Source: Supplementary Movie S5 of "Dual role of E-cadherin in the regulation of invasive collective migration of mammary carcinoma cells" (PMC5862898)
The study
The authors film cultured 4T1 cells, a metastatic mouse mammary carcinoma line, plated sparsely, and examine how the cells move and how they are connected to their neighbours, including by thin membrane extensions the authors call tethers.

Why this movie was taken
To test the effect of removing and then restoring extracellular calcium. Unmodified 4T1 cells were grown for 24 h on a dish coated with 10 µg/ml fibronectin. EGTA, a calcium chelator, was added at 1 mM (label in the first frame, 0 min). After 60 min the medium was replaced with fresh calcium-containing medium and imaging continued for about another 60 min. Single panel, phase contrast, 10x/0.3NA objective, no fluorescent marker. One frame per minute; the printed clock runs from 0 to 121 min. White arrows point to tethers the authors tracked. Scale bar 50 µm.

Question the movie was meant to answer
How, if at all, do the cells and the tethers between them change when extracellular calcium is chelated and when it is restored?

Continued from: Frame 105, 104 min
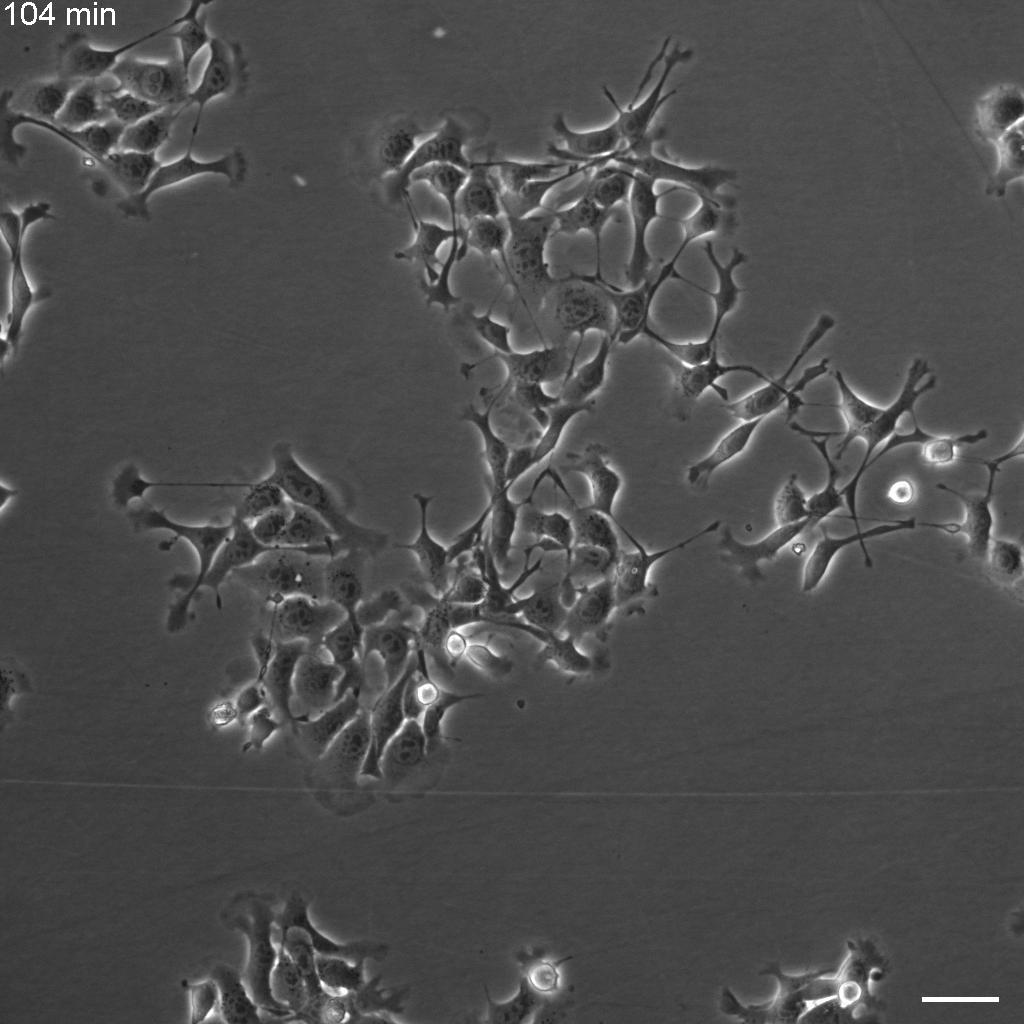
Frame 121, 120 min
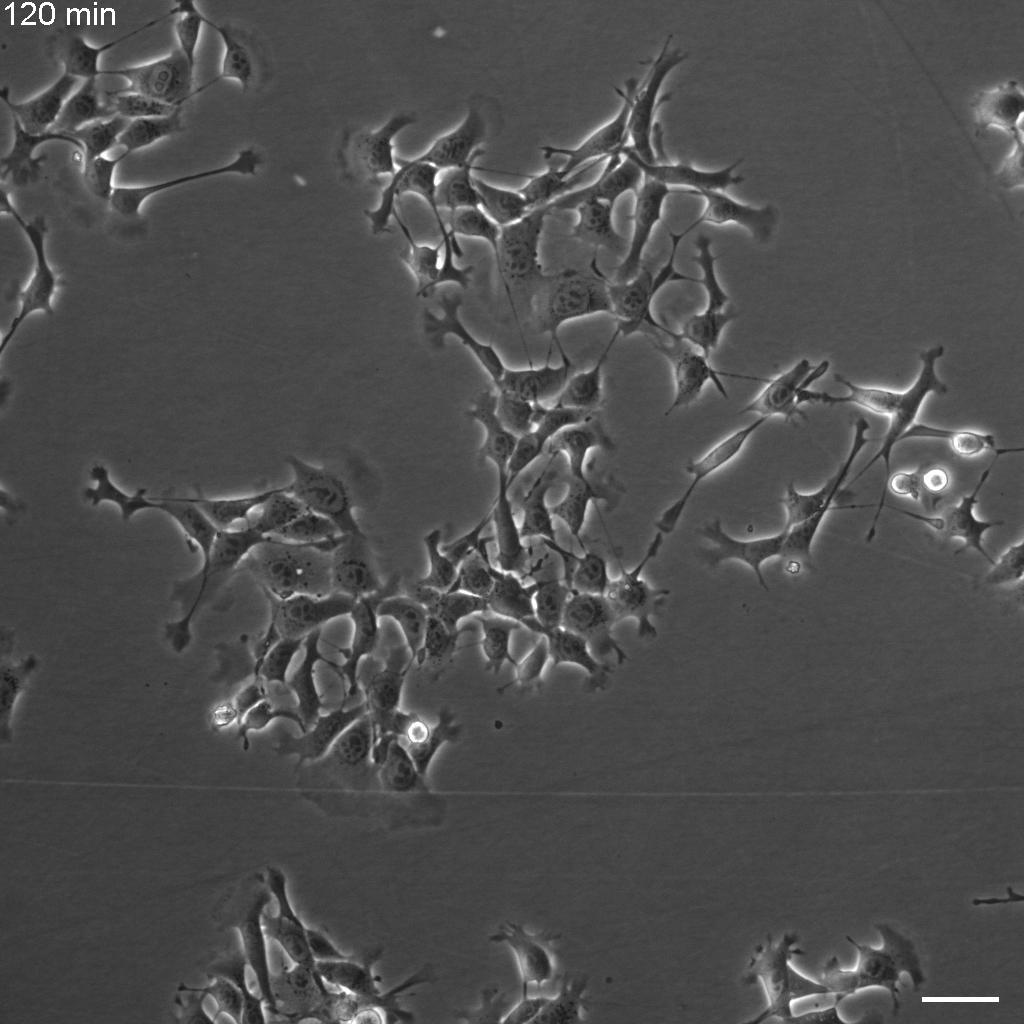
The carcinoma cells now move as a network that makes, stretches and replaces its links, rather than closing into a sheet. The lower spindle of the right-hand chain thins and advances while the central island's right-hand cell swings its long process toward it. Their tips come almost together by about 120 min, so protrusion can bring a new bridge within reach; contact or cadherin engagement is not resolved. Between the upper and central islands the opposite occurs: cell bodies part, leaving long fine threads, as expected if contact points hold while traction pulls the bodies away. The fan-shaped end at the far left also keeps its strand as a neighbour extends an arm beside it.

Links still fail: the upper-left island's outer cell elongates without its former thread. In the right-hand group, a spindle rounds up by 107–109 min and appears to be hauled toward its long process, probably by myosin after its rear lets go. The long-lived strand there remains, but bends sharply by 120 min where a second process crosses it, so the two are probably attached and under tension.

The round cell near the bottom respreads by about 112 min without visible cleavage, weakening my mitosis reading; a central-island sphere also flattens.

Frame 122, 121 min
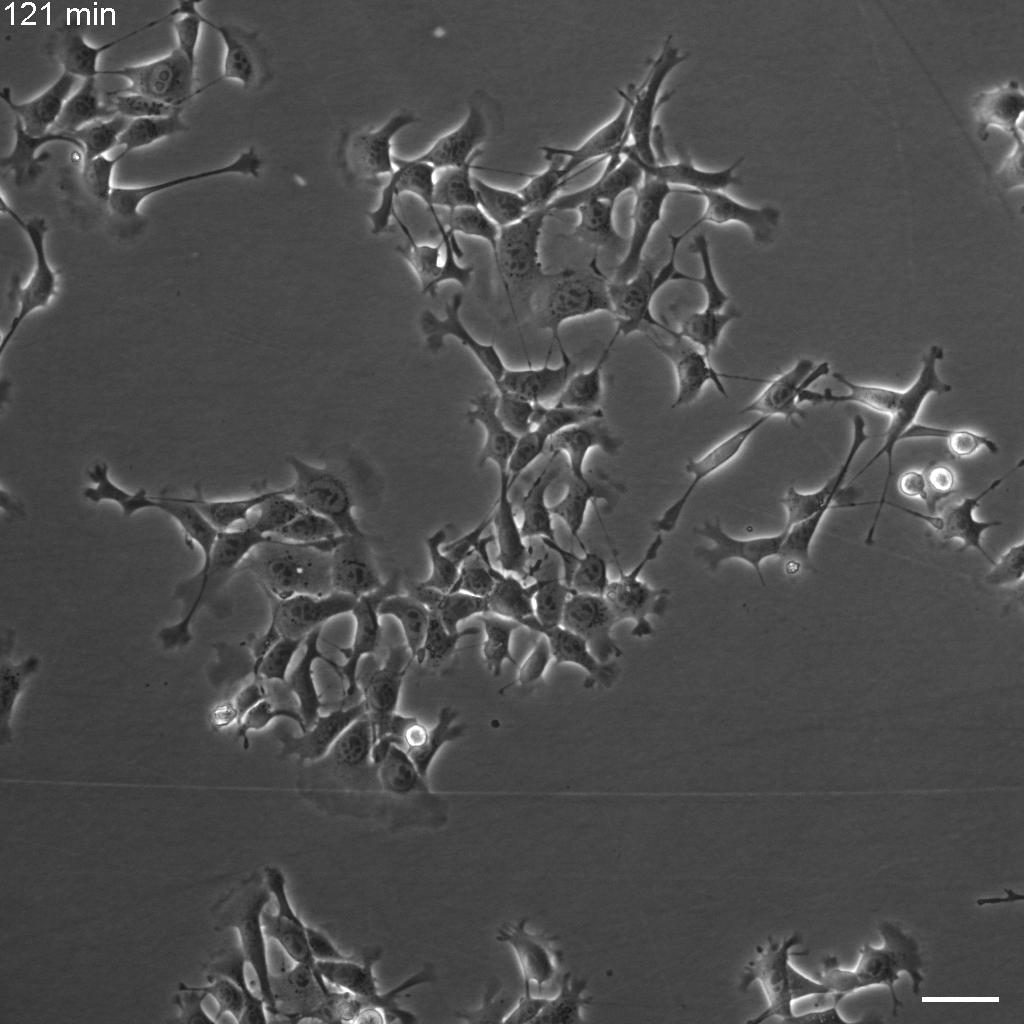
The carcinoma network releases one loaded link as others hold, showing that restored calcium has not locked its contacts. In the right-hand group, a three-way meeting of strands beside an oval cell gives way within this minute: that cell becomes rounder and keeps a short, knob-ended process, while the nearby star-shaped cell's strand swings away and runs straight toward the field edge. A bent tether straightening so quickly fits stored tension, probably myosin-driven, pulling a local adhesion apart without breaking the strand. The adjacent bright spheres also draw slightly closer.

The tips between the right-hand chain and the central island are close but separated by a thin gap, so that bridge is not complete. Fine threads below the upper island and the strand to the far-left fan persist, as does the kinked strand across the right-hand group, which was already present in low calcium.

Overall, chelation promotes contraction and uneven tether loss, and recovery brings spreading and renewed linking. Survival of some tethers argues against calcium-dependent cadherins being their only support.

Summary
4T1 cells balance three forces: integrin grip on fibronectin, adhesion to neighbours (cadherin bonds need calcium) and myosin tension. At 0 min, spread cells form loose islands with some tethers. Within 1–2 min of EGTA, gaps widen and several arrowed strands break or retract, fitting direct loss of cadherin bonding. By 17 min, many cells are narrow, oval or spherical. Through 59 min the response stays uneven: some cells round abruptly, others respread without calcium, and some strands persist or appear as bodies retract. The medium change at 60–61 min washes away several clumps of spheres, exposing their weak matrix grip. Surviving round cells begin spreading by 64–65 min, lamella first, and by 75 min lamellae have narrowed many clefts. From about 93 min cells part again, drawing out threads while neighbours approach and link elsewhere. At 121 min they form a spread, loosely linked network, not a sealed sheet. Molecular roles are inferred from other work, as nothing is labelled: 4T1 cells keep E-cadherin, with no N-cadherin detected in one study (PMC11391819), and calcium depletion elsewhere triggers actomyosin contraction (PMC1444913).

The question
The movie answers partly. Cell shape responds clearly: chelation brings contraction and rounding (0 versus 17 and 59 min), and calcium return is followed by respreading and renewed linking (61–75, then 121 min). Tethers respond unevenly. At the arrowed sites, the lowest and central tethers and one of the left pair are lost by 2 min, the other left strand by about 7 min, and the upper one only after about 12–14 min. The left star-shaped cell's strand and the right-hand chain's link also exist through 59 min, and a strand in the right-hand group, exposed by about 14 min, survives chelation, washing and recovery to 121 min. Calcium therefore supports many contacts but is not every tether's only support. The authors' legend to another movie says E-cadherin-depleted 4T1 cells do not form tethers, so formation and persistence may have different needs. Recovery keeps some old links and adds new ones, including a strand drawn from one left-hand cell after 72 min. Without a mock medium change or labelled cadherin, effects of fresh medium and true junction repair remain unresolved.

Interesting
Weakly attached spheres stay clumped without calcium: the trio below the central island persists from about 14 min until the wash. Membrane continuity, incomplete abscission or calcium-independent adhesion could hold them. Clumping is clear, its cause is not; membrane dye, midbody labelling and gentle flow would help.

Contraction is reversible while calcium is low. The oval cell above the left-hand island re-forms spiky edges by 17 min, and others respread by 34 min. I am confident of the shape changes, less so that magnesium-supported integrins explain them. Blocking integrins, varying magnesium and inhibiting myosin II would test this.

Cells apparently divide during chelation. The lone sphere beside the left-hand island becomes three lobes from about 28 min, suggesting multipolar division; blebbing or fragmentation could look similar, so confidence is low to moderate. Labelled chromosomes and spindle poles, compared with and without EGTA, would show whether chelation contributes.

